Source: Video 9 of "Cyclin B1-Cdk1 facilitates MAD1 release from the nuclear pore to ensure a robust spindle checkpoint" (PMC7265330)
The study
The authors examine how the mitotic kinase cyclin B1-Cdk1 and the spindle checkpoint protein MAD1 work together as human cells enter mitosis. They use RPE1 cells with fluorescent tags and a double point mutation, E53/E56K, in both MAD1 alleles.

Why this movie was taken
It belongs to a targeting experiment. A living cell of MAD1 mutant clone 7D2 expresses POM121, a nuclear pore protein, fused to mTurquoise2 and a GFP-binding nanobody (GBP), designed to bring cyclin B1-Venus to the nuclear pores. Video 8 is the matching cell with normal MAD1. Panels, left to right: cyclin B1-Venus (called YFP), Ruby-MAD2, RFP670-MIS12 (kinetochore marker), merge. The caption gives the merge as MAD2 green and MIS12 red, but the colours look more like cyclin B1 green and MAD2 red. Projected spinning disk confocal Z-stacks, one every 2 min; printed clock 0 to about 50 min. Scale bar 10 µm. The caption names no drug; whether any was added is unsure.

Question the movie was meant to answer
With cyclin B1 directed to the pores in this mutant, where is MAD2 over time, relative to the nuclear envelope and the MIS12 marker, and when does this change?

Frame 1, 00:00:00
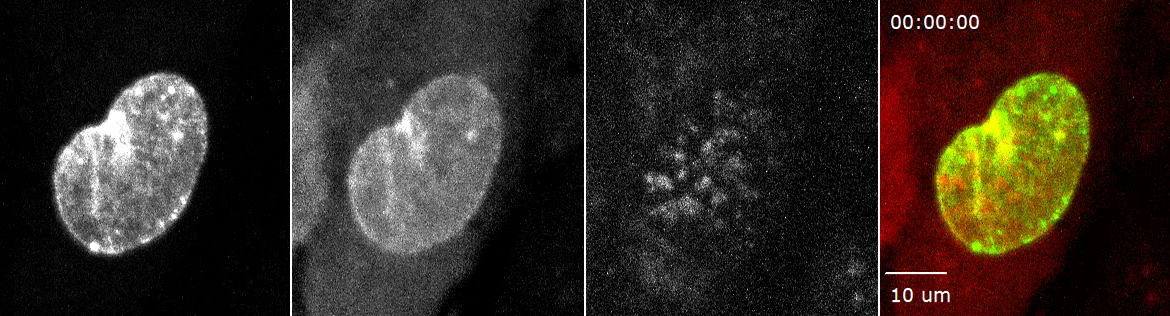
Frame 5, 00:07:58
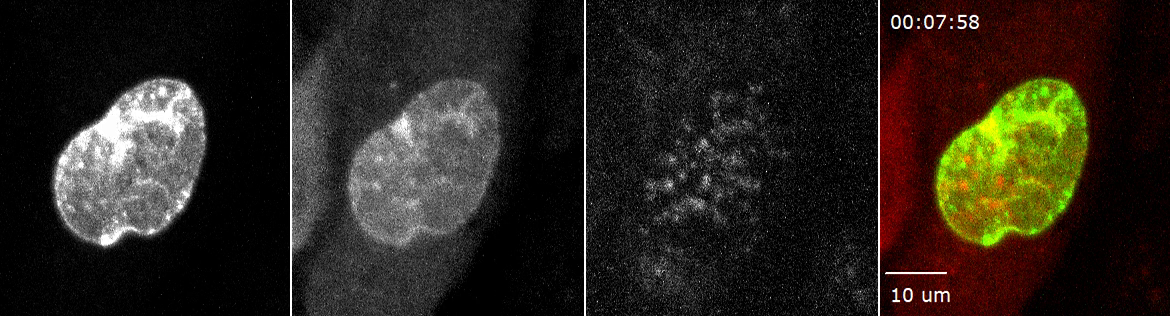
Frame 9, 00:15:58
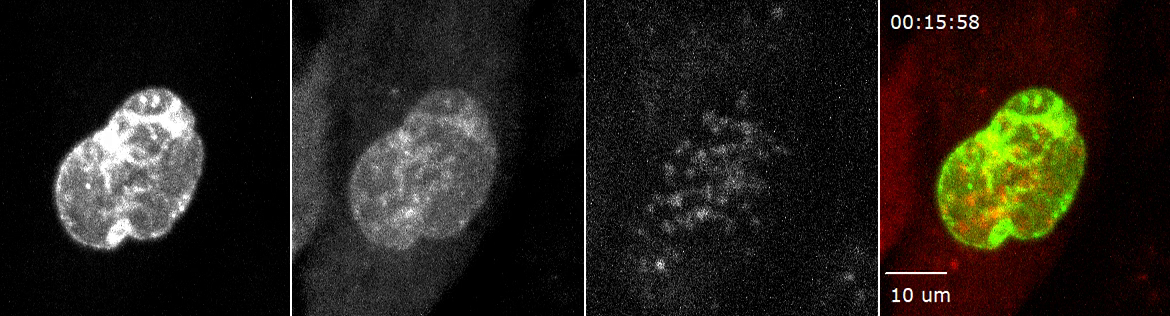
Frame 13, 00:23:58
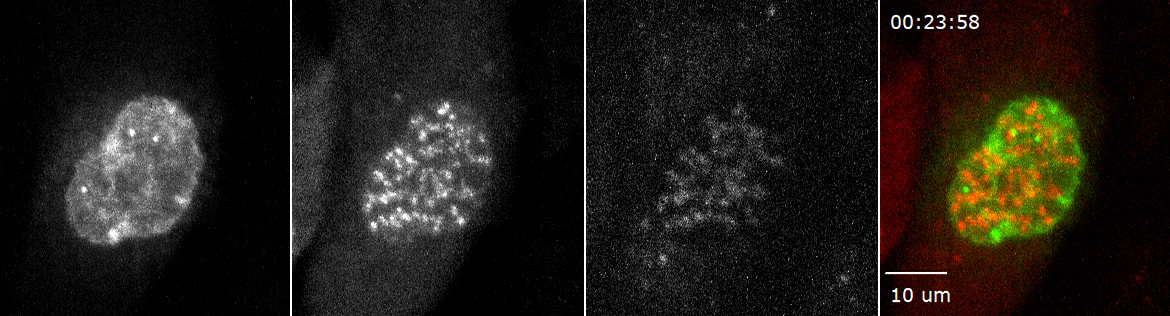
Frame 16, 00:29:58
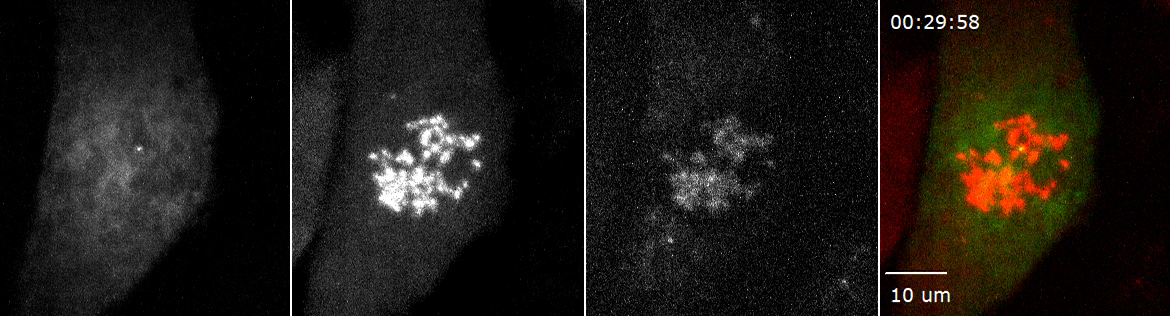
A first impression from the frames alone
MAD2 loads onto kinetochores before the envelope leaks, despite the MAD1 mutation. Seen: MAD2 patches gather on MIS12 foci from about 10-16 min while cyclin B1-Venus is still confined to the nucleus, and the MAD2 rim loses contrast while the cyclin B1 rim stays. Known from the companion cell: untethered clone 7D2 (Video 2) keeps its MAD2 rim until cyclin B1 spills out. Inference: cyclin B1-Cdk1 held at the pores can stand in for its direct binding to MAD1 and release MAD1-MAD2. This is probably the intended result, but it rests on one cell.

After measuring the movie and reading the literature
Pore-tethered cyclin B1 and early MAD2 loading
In one filmed cell whose MAD1 cannot bind cyclin B1, with cyclin B1 instead tethered to the nuclear pores, the checkpoint protein MAD2 began gathering on kinetochores about 12 minutes before the nuclear envelope visibly leaked; the source paper already reports this kind of rescue, but not this kinetochore timing and not the proof that the pore itself is where cyclin B1 acts.

What could not be tested comes first. There is one tethered mutant cell, no untethered mutant movie that has both MIS12 and no reversine, no kinase-dead or non-pore tether, and no MAD1 image. Cause is therefore not established here.

MAD1 and MAD2 wait at nuclear pores and must leave them to load on kinetochores. The E53/E56K mutation stops MAD1 binding cyclin B1, and the authors find that clone 7D2 then recruits MAD2 only at envelope breakdown (Fig 5). The movie asks whether anchoring cyclin B1 at pores corrects this.

The observation holds in 1 of 1 cell. MAD2 excess on MIS12 foci rises from 0.05 in frame 1 to 0.16 in frame 6 (9:58) and 0.35 in frame 11, with no trend away from MIS12. Frames 6-14 exceed baseline in 3 of 3 analysis settings, and cyclin B1 overlap does not explain the correlation. Cyclin B1 first leaks in frame 12. Because it is tethered, I also used soluble MAD2, which equalises no earlier, in frames 13-14. Onset leads the leak by about 12 min; a stricter criterion gives 6. Most loading still comes around the leak. The MAD2 rim is weak and fades slowly while a cyclin B1 rim remains.

The tethered cell with normal MAD1 also loads early, but by 4-6 min, so the mutant is not simply catching up with it. Untethered 7D2 in reversine shows no rise. V2 and V3 lack MIS12; their MAD2 rim and texture change within about a frame of cyclin B1 exit.

The interpretation is the authors' own. They report rim release 2-4 min before breakdown in 10 of 10 tethered cells, citing this video. Clear rim loss here in frames 10-12 is compatible with that; kinetochore onset is a different measure and is not plotted in Fig 7 or Fig S5.

Pore-local action is one reading. The tether also makes cyclin B1 almost wholly nuclear, with cytoplasm/nucleus 0.02-0.06 against 0.25-0.38 in four untethered movies at frame 1. Cyclin B1 import coincides with MPS1 arrival at kinetochores (PMC6446853), so excess nuclear cyclin B1 or a long prophase could produce early loading. I give pore-local action about 50%.

Verdict: observation confirmed in one cell, mechanism partly supported, result already in the source paper. Only the onset time is unreported, and on one cell it carries little weight.

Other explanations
(1) Excess nuclear cyclin B1, not pore-local (about 35%). For: cytoplasm/nucleus at frame 1 is 0.04 in V9 and 0.06 in V8 (0.02 later in V9), against 0.25-0.38 in V2, V3, V6, V7; import of cyclin B1 coincides with a burst of MPS1 at kinetochores (PMC6446853). Against: display scaling differs and part of this ratio is the tether itself. Needs a nuclear non-pore tether; cannot be run. 
(2) Delayed leakage or long prophase (about 25% as a contributor, overlaps 1). For: cyclin B1 is already nuclear at frame 1, at least 22 min before the leak, and the lead is longer than in V8. Against: other movies start too close to the leak to compare. 
(3) Anchored Venus hides an earlier leak (about 5%). Against: soluble MAD2 does not equalise before frames 13-14. 
(4) Bleed-through or overlap (under 3% for the rise). Against: shifted and non-MIS12 controls, partial correlation, flat V7. For: a small baseline excess of 0.04-0.07 exists at frame 1 in all 4 MIS12 movies, so only the rise is counted. 
(5) Chance variation of one cell (about 10% for the length of the lead).

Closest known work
PMC7265330 (source; passages and three figures opened): same cells, same tether and same conclusion; it scores release from the rim (2-4 min) where I score kinetochore onset. What is left as new is only that onset time in one cell. PMC7298293 (passages opened): MAD1-3EK mutant and a corona role after NEBD; discusses the pore role, no pore tether in the passages read. PMC6446853 (passages opened): MAD1-dependent cyclin B1 at kinetochores, and MPS1 arrival coincident with cyclin B1 import; basis for rival 1. PMC5253641 (abstract only): CDC20-MAD2 complex forms in prophase. The Drosophila Mps1-Megator paper is cited in the review history but not opened.

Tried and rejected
Whole-edge minus interior rim index: negative even with a visible rim, rejected. Distance-profile rim gave NaN from an empty bin; fixed in a check. Fraction of kinetochores above the 95th control percentile: too noisy (0.12-0.85). V2 and V3: no MIS12, and MAD2 already forms central patches at frame 1. In V2 and V3 MAD2 rim and texture begin to change within about one frame of the cyclin B1 shift, so a one-frame lead there is not ruled out. Earlier leak hidden by anchoring: tested and rejected. V1, V4 and V5 not opened. V6 (parental, reversine) shows only a weak, late rise (0.02-0.12) and is not a clean positive control.

